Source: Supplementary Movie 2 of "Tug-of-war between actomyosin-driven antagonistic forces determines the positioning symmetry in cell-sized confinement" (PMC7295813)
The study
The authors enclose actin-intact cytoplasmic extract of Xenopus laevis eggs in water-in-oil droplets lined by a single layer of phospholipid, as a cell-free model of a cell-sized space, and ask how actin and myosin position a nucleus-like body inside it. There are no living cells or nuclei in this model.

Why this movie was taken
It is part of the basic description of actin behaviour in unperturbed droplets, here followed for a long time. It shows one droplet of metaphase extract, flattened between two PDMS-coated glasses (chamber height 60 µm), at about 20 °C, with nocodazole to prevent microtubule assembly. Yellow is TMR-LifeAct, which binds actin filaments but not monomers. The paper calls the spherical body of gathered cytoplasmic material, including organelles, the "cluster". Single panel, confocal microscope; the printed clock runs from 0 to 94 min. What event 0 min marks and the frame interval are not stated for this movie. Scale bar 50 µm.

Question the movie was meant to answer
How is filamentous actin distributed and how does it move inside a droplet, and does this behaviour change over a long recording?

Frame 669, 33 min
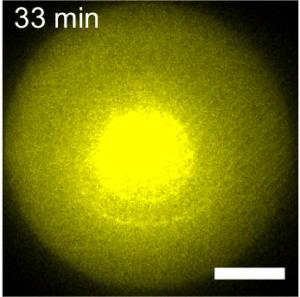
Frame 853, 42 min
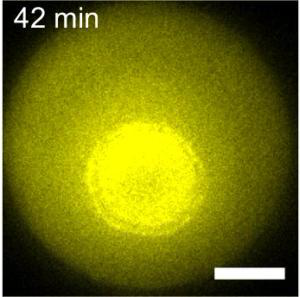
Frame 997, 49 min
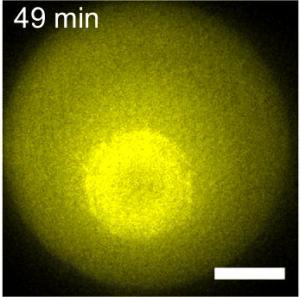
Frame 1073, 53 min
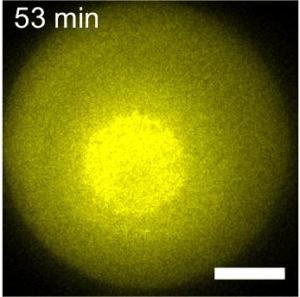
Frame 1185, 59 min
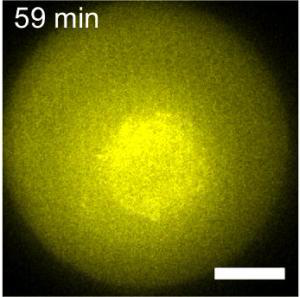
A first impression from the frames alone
The cluster rocks about 7 µm once per actin front, moving outward as the far-side front closes and back before the next. The tracked notes show that from about 30 min each contraction displaces the whole body (both opposite edges move together) toward the nearest boundary and then returns it. This stroke sits on top of the slower wandering. A symmetric centring wave should give little net stroke, so the phase order suggests that network from the larger and smaller cytoplasmic sides arrives at different times and pushes or drags the cluster in turn (inference). No link to the boundary is resolved, so a transient bridge pulling it outward is not needed but not excluded. The background describes neither the stroke nor its phase.

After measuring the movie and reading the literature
Off-centre cluster rocks once per actin wave
In a droplet of frog-egg extract, the off-centre ball of organelles shifts about 7 micrometres towards the nearest wall while the actin wave from the far side is travelling in, then returns before the next wave; the authors' own oscillating droplet shows the same timing, but what pushes or pulls it is not settled.

What is missing comes first. Nothing here separates force from timing: that needs the far wave cut before contact, or flow data, and the only centred movie opened is too saturated to serve as a control.

The rocking itself is real. In Movie 2 the organelle cluster sits below the droplet centre and, after about 30 min, shifts by roughly 7 µm once per actin wave, at a period lengthening from 66 to 78 s. A weaker stroke of about 3 µm is present earlier. The droplet outline stays still. Between 42 and 52 min the cluster has a dark core that moves with the outline (r=0.86, three quarters of the amplitude), so brightening rims do not explain it there. Later the core hardly follows (slope down to 0.10), probably because its contrast is lost, and the claim then rests on opposite edges moving together. The stroke is only roughly along the off-centre line.

Actin coming from the far side predicts cluster position in 4 of 4 windows after 30 min, and its delay grows with distance in the way an incoming front should. Near-side timing is unstable: 7 of 16 tests exceed chance.

The paper already reports such an oscillation in another droplet (Fig. 4a,b, Movie 12) and explains it as waves pushing inward and bridges pulling outward. Bright field in that movie gives strokes of 17-22 µm. In 6 of 6 cycles the cluster's fastest outward motion follows the far front's passage at 45-55 µm from the droplet centre by 4-12 s. So 2 of 2 rocking droplets share the timing; two short movies of one-way motion show no rocking.

Two results went against the simple idea that the far wave hits the cluster and pushes it. The cluster turns outward while the front is still some 30-45 µm from its edge, and the outward stroke ends about when the near front leaves the wall. The second is what a near-wall network would do if it pulled the cluster and then detached, which is close to the authors' model; their visible bundles and laser cut also support it. Pull through the gel or fluid from the far side fits the timing too.

What is left as new is modest: a smaller, hour-long case of the known oscillation, in a movie shown only for persistence, and the finding that in both droplets it keeps a fixed phase to the far-side wave, which the paper does not plot and its model, with waves only centring and bridges forming at random, does not predict.

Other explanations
1. Near-wall bridge or network pulls outward, then detaches as the near wave and carries the cluster inward (close to the paper's model). For: bundles and laser cut; outward turn before far-front contact; outward stroke ends as the near front leaves the wall (5 of 5 cycles tested at 88-96 µm, 24-36 s). Against: bridge formation is modelled as stochastic, while the stroke repeats every wave for an hour in Movie 2, and no bridge is resolved there. About 35%.
2. Elastic recoil, cytoplasmic backflow or a mixture, with far-front timing only a marker: about 20%. No flow data.
3. Artefact as whole explanation (rim brightening, drift, focus): under 5%. Against: core co-motion, still outline, bright-field motion in Movie 12. Motion through the confocal plane may contribute. A halo from the cluster's own edge may add to the nearest far-side signals, but does not give the distance-dependent delay.

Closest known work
- PMC7295813 (source, opened): nearest. Same system and same oscillation in another droplet, attributed to bridges. Left as new: the same rocking, smaller and lasting an hour, in Movie 2, and the side-resolved wave timing in both movies.
- PMC13639344 (opened, passages): review by the same line of work. Near-side waves are absorbed early by an off-centre cluster and far-side waves cross to it; outward force still assigned to bridges; no per-wave rocking in the passages read.
- PMC7173961 (opened, passages): egg-extract droplets with persistent contraction; centred aggregates fluctuate without temporal correlation at 0.5 min sampling; transient clutch at the boundary; no wave-locked stroke in the passages read.
- PMC5783953 (abstract only): oscillations in an active elastomer, no cluster.

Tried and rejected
- Contact pushing by the far front: came out against, since the cluster turns outward before contact.
- Halo test for the far-side signal: bands at four distances show an incoming front.
- Interior registration in phase averages: inconsistent; the dark core was used instead, and works only at 42-52 min.
- Best-lag search in a check picked wrong cycles of a periodic signal; peak times were used.
- Ring-peak tracking per phase bin: noisy.
- Near-side front as a stable phase marker in Movie 2: failed.
- Movie 1 as centred control: saturated.

